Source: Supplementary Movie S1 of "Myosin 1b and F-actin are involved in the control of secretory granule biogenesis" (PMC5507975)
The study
The authors ask whether the motor protein myosin 1b and the actin cytoskeleton have any role in how hormone-storing secretory granules form at the trans-Golgi network. They use neuroendocrine PC12 cells and a simplified model, COS7 cells (monkey kidney fibroblast-like) made to express chromogranin A (CgA), a granule protein that induces granule-like structures in them.

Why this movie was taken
It is the control for a knockdown experiment. COS7 cells received a non-targeting control siRNA and, 24 h later, a plasmid encoding CgA-GFP; they were filmed live about 5 h after that, at 37 °C. The single grey channel is CgA-GFP, marking CgA and the carriers containing it; there is no separate Golgi or nuclear marker. Spinning-disc confocal, 100× objective, one panel, 512 × 512 pixels, 214 frames. The methods give 5 frames per second (100–200 ms exposures), but the figure legend gives tracked positions every 150 ms, so the exact interval is uncertain. No clock or scale bar is printed.

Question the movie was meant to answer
In control cells, where are CgA-GFP carriers found, how many are there, and how, if at all, do they move over time?

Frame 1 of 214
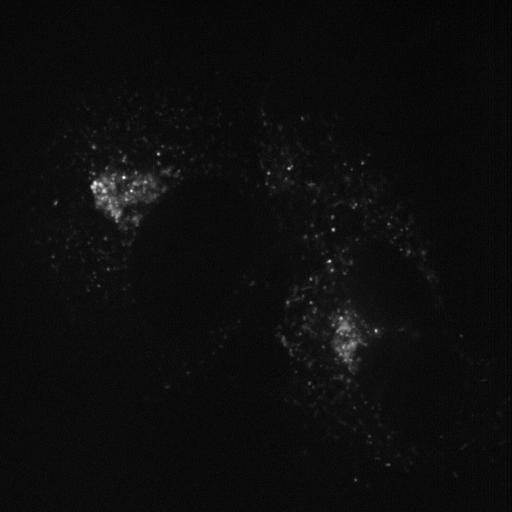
These COS7 cells are making chromogranin A, a cargo they do not normally package, and have already moved much of it through the early secretory pathway. CgA-GFP is synthesised into the ER, passes through the Golgi and reaches the trans-Golgi network (TGN). From other work, chromogranins condense in the mildly acidic TGN lumen (PMC9526250) and are enclosed in budding membrane, and the carriers then usually travel along microtubules. The study asks whether myosin 1b, a membrane-binding motor, and actin help those carriers form. This control cell population keeps its myosin 1b, so it sets the baseline for carrier number, position and movement.

About 5 h after transfection, CgA-GFP is concentrated in two granular masses, probably the Golgi/TGN regions of two neighbouring cells. The compact cell's mass curves against a large signal-free area, probably its nucleus. The more scattered cell's mass abuts two such areas parted by a thin wedge of cargo, so that cell probably has two nuclei or one deeply cleft nucleus. Outside the masses lie some 250 detectable puncta of unequal brightness, so carriers have evidently already formed and dispersed. There is little reticular haze, which suggests that little CgA remains in the ER, though dim signal could be missed. Some puncta could be endosomes or lysosomes holding CgA-GFP. A single frame cannot show which carriers move, or whether any are leaving the TGN.

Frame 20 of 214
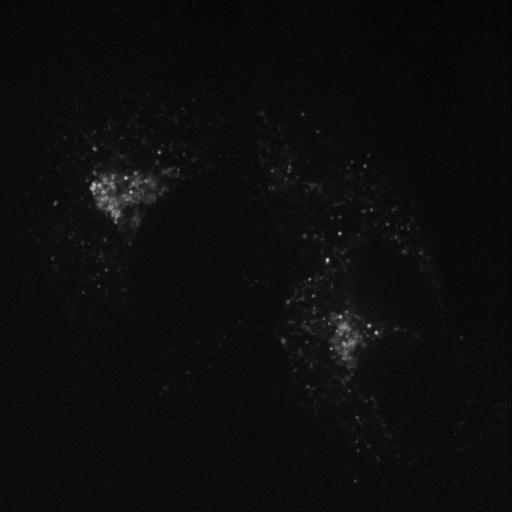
The carriers are in a mixed state of motion: over these roughly 3–4 s most CgA-GFP carriers stay almost in place, while a few travel. The clearest run starts just outside the scattered cell's TGN, where one carrier heads steadily outward by about ten of its own diameters in roughly 2 s before it is lost. So long and straight a path is hard to explain by diffusion; kinesin on a microtubule is the probable cause, though neither is labelled. The carrier was already separate, so its formation is not shown.

By contrast, one bright carrier in the scattered cell's perinuclear cytoplasm barely shifts, as if tethered. A neighbour drifts to and fro, ending only about two of its own diameters away, which suits confined diffusion or brief engagement of opposing motors. The two Golgi/TGN masses keep their position and shape.

By the end, a second bright punctum sits beside the scattered cell's TGN mass, next to one that stayed put. It could be a newly released carrier, but no budding is resolved, and it may have come into focus from another depth. Carrier numbers show no clear change, as expected over a few seconds.

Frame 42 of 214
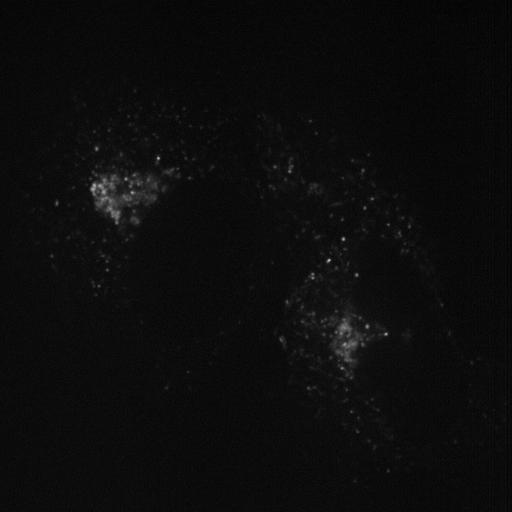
Carriers keep moving independently while the TGN masses hold their place, and one carrier is separating from the TGN in fits and starts. Of the two bright puncta beside the scattered cell's mass, the one that stayed put before now steps outward by about two and a half of its own diameters, falls back most of that way, then moves out again. Its neighbour hardly moves. The path leads into the cargo wedge between this cell's two nuclear areas. Reversal along one line would fit opposing motors on a microtubule, though diffusion in a narrow space is possible; the carrier's formation was not seen.

The tethered-looking carrier again barely moves, and its slight dimming matches that of the whole field. Its neighbour drifts nearly two diameters and then stops. A third carrier leaves the tethered one's side and draws level with another one, with no evidence of fusion. Late on, a punctum beside a nuclear area appears as a blur and sharpens in place, which favours a change in depth over a fast arrival.

In the compact cell, a bright ring-like knob becomes distinct near the TGN tip, possibly a swollen TGN or endosomal compartment, while a faint strand of cargo beyond it persists.

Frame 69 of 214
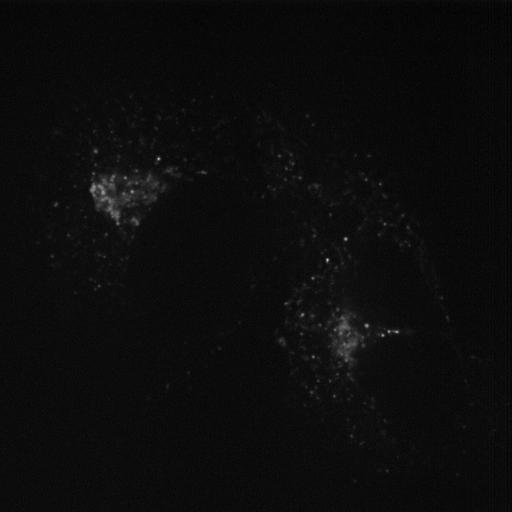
The scattered cell's TGN region now has several CgA carriers lined up along the wedge of cytoplasm between its two nuclear areas, and they come from opposite directions. The carrier that was edging away advances about two more diameters and stops. A second then comes into focus farther out, moves inward and halts beside it within about a second, while a third creeps out from the TGN side and stops behind. Another punctum lies far out on the same line for only two frames. Traffic both ways on one line would fit shared microtubules carrying kinesin- and dynein-driven cargo, but the nuclei may simply leave no other route. This makes a budding tubule a poor explanation for the outermost carrier, although no filament or membrane is resolved.

Elsewhere in this cell, the carrier that had drawn level with a stationary one separates from it and travels on by about five diameters, so the two had not fused. The punctum beside the nuclear area blurs out in place, as expected of a change in depth, while the tethered carrier and its neighbour remain nearly fixed. A short streak lies just beyond the compact cell's TGN tip, either a tubular carrier or one in motion. Both TGN masses hold their shape.

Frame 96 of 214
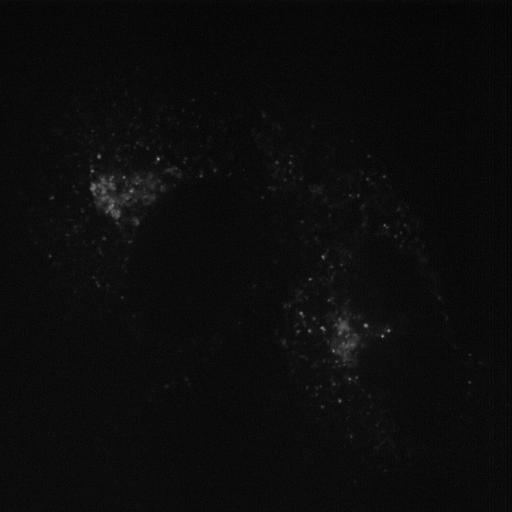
The carriers lined up beside the scattered cell's TGN show no outward run. The innermost hardly moves, while the outermost draws in by about two diameters until it overlaps the next, leaving three bright puncta where there were four. Once they overlap, their combined signal holds for a moment and then falls by about half within a second. Two fused carriers should have kept their summed cargo, so one more likely left the focal plane or moved off. Pausing and reversal would fit opposing motors or a tether, and a shared track remains only a guess.

Of the two nearly fixed carriers in this cell's perinuclear cytoplasm, one fades over about 2–3 s with almost no movement and is then lost, which suits a drift in depth better than release into a fast run. Its partner shifts slightly and dims.

In the compact cell, the streak beyond the TGN tip gives way early to two puncta that then stay almost in place. Tubule fission or two separate carriers passing could explain this. Both TGN masses persist. Fewer dim puncta are visible by the end, but the whole field has lost about a quarter of its signal, and bleaching on that scale accounts for nearly all of the loss.

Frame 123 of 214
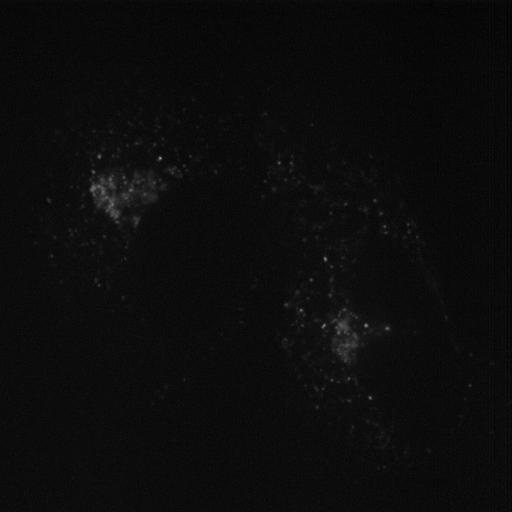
A CgA carrier leaves the scattered cell's TGN in a directed run, the clearest export step so far. It sits as a distinct bright spot at the edge of the mass, then sets off outward and covers about fifteen of its own diameters in roughly 2 s, passing a stationary carrier without stopping. It pauses well outside the TGN for about 2 s, slips slightly back, and is starting outward again at the end. Kinesin on a microtubule is the probable cause, though neither is labelled. Because the spot was already distinct before it moved, departure is seen but budding is not.

In the wedge between this cell's nuclear areas, the file shortens to two by transport: the middle carrier moves back toward the TGN by about two and a half diameters within a second, then blurs from view, perhaps drawn by dynein. The innermost stays put. The outer one brightens, then blurs and recovers in place, as movement in depth would produce.

Along the cell's far side, faint cargo and a fixed punctum lie in a narrow strip between the nuclear area and the cell edge. Cargo confined to thin cytoplasm, a tubule or signal at the margin could look alike. Both TGN masses persist, so export over these few seconds removes too little cargo to change them visibly.

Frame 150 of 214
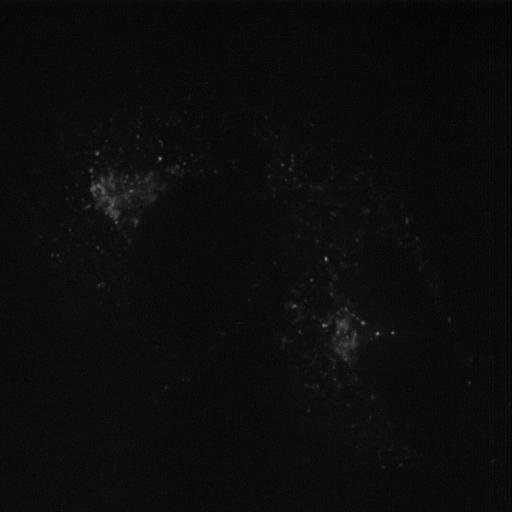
The scattered cell's CgA carriers beside the TGN become a file of three again as one moves in from the TGN side. A dim punctum near the TGN edges outward along the wedge between the nuclear areas, brightens and stops between the other two, where it stays. The inner carrier slips only slightly back toward the TGN, and the outer one shifts outward by less than one diameter. A second, fainter carrier separates from the outer one and glides outward along the same line for about five diameters over roughly 2 s before it is lost. The file is therefore fed from the TGN side and loses a carrier outward, which supports a shared path, though a microtubule is still inferred.

On another side of this TGN, the carrier that had paused after leaving resumes its outward course early in the interval, covers a further two to three diameters and is lost, so its export proceeds in steps. The tethered-looking carrier stays anchored.

The faint far-side strip holds its place and keeps one fixed punctum, which suits cargo confined between nucleus and cell edge, or a stable tubule.

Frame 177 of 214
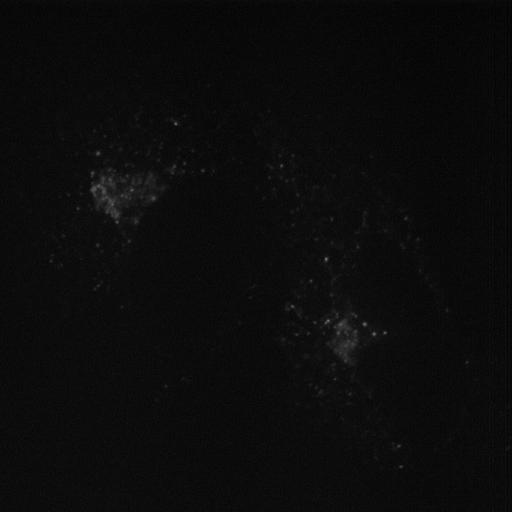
A CgA carrier in the compact cell switches from pause to run, a clear case of directed transport. It sits motionless beside the TGN mass for about half the interval, then travels away from it by roughly nine or ten of its own diameters, mostly within 1–2 s, fast at first and nearly stopped by the end. The distance and consistent direction are hard to explain by diffusion. Kinesin engaging a microtubule is the probable cause, though neither is labelled. Because the carrier was already separate, this run follows formation and shows no budding.

In the scattered cell, the three-carrier file holds still, then its outer two move back toward the TGN at different moments: the middle one slides in slowly by about one diameter and partly returns, and the outermost then jumps in by nearly two diameters. The innermost barely shifts. Separate timing suits carriers with their own motors or tethers better than one retracting tubule, and dynein could drive such returns.

Midway, a carrier arrives in this cell's distant cytoplasm, shifts a couple of diameters and halts, while another near it hardly moves. The tethered-looking carrier in the perinuclear cytoplasm remains fixed. Both TGN masses persist, so pausing dominates, punctuated by brief runs.

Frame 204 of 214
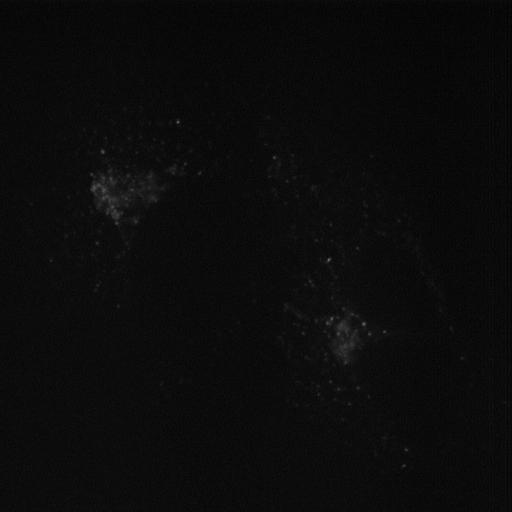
A CgA carrier in the scattered cell runs along the narrow strip of cytoplasm between a nuclear area and the cell's far edge. It rests at one end of the strip, then moves along it by about twelve of its own diameters in roughly 2–3 s before fading from view. Its course follows the strip past other, stationary cargo, so this strip is a route carriers use. The probable driver is a motor on a microtubule running beside the nucleus, and crowding between nucleus and margin would keep the carrier on this line. Fixed signal along the strip could still include a tubule or cargo at the cell margin.

Most other carriers are paused. In the file beside this TGN, the innermost and outermost barely change, while the middle one slips back toward the TGN by about one diameter. In the distant cytoplasm, a bright carrier shifts a couple of diameters, then nearly halts, as though it loses its motor or is captured.

In the compact cell, a faint, curved strand intermittently trails from the TGN tip, where cargo was strung out before. It could be a TGN-derived tubule drifting through focus or several carriers on one path; no scission is resolved. The TGN masses and the tethered-looking carrier hold their places.

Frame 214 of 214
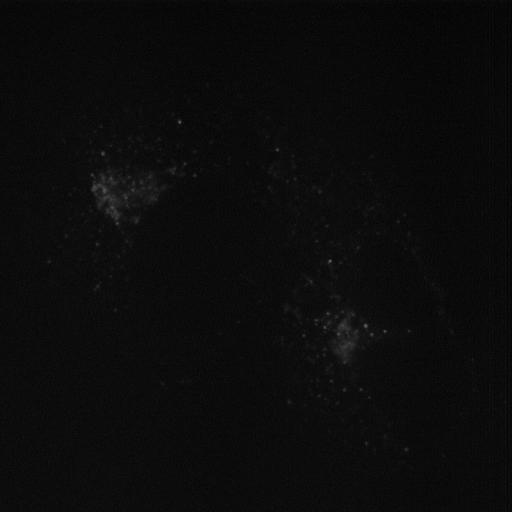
A peripheral CgA carrier in the scattered cell probably goes from pause to run. One of two bright carriers in the distant cytoplasm creeps at first, then a punctum lies progressively farther along, ending about ten diameters away and closer to the TGN, while its partner stays put. It is not clearly seen at every step, so its identity is inferred. An inward run would suit dynein on a microtubule, though neither is labelled.

Beside the TGN, the file of three barely moves, but a fourth punctum appears at the very end farther out on the same line. This supports a shared path; a fast carrier or one entering focus could explain it, and no scission is resolved.

The TGN masses, the far-side strip of cargo and the tethered-looking carrier in this cell's perinuclear cytoplasm hold their places. Across the movie, these control cells thus keep many carriers both near the TGN and dispersed, mostly paused with brief runs either way; carrier departure from the TGN was seen, but budding itself was never resolved.

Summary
These COS7 cells concentrate CgA in the Golgi/TGN and disperse it in many small carriers. From other work, chromogranins condense in the TGN (PMC9526250), are enclosed in budding membrane and are usually moved by microtubule motors; the movie shows only CgA-GFP. It spans about 32–43 s (150–200 ms per frame). At the start, two probable Golgi/TGN masses are already surrounded by some 250 detectable carriers. In the first 1–3 s one carrier runs outward from beside the scattered cell's TGN, while most stay put. By 8–12 s several line up between that cell's two nuclear areas, arriving from both directions; the file then loses and gains members until the end. At about 14–22 s a carrier leaves the edge of the same TGN and runs about fifteen diameters outward, pauses and moves on. At about 25–35 s a carrier in the compact cell runs outward, and at 28–40 s another runs along the scattered cell's far margin. In the last 1–2 s a peripheral carrier probably runs inward. The masses keep their shape and place but dim by roughly half along with the carriers, probably mainly through bleaching.

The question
The movie answers this largely. Location is clear: carriers lie around the TGN masses and out to the periphery (frames 1, 42). Number is approximate: at one brightness cut-off, about 100 outside the TGN in the compact cell and 160 in the scattered cell at frame 1. The fall to about frame 123 is close to what dimming alone predicts. By frame 214 about a third fewer remain than it predicts, which focus, compression or real loss could explain. Movement is mixed: in about nine of ten tracked intervals of 1–2 s, a carrier moves less than its own diameter, while a few make runs of about ten to fifteen diameters, outward (frames 5–17, 97–109, 164–174), along the margin (184–199) or, less certainly, inward (209–214). Tracking favours bright carriers. Departure from the TGN edge is seen once clearly, but budding is not resolved, and without a scale bar speeds cannot be given. This control alone cannot test myosin 1b; that needs the knockdown cells, counted across many cells.

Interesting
1. Carriers repeatedly occupy one line beside the scattered cell's TGN (frames 42–214), in the cleft between two nuclear areas, and move both ways along it (frames 54–60, 101–104, 132–146). The cleft may simply channel them, or it may hold microtubules with pause sites; a TGN tubule fits the inward arrival poorly. Recurrence and two-way movement: confident; cause: uncertain. Test: co-image tubulin, a nuclear stain and a TGN membrane marker, then add nocodazole.

2. A bright carrier in the scattered cell's perinuclear cytoplasm stays within about two diameters throughout (frames 1–214) while others move, one of them leaving its side (frames 38–49). It could be tethered to actin or held by opposing motors, or be a lysosome containing CgA. Near-immobility: confident; identity: low. Test: label actin and LAMP1, and disrupt actin or microtubules.

3. Cargo along the scattered cell's far side lies in a narrow strip between nucleus and cell edge, holding both fixed puncta and a carrier that runs along it (frames 184–199). It is probably a corridor of thin cytoplasm, though some fixed signal could be a tubule or cargo at the margin. Run: confident; nature of the fixed signal: low. Test: add plasma-membrane and tubulin markers and take fast z-stacks.

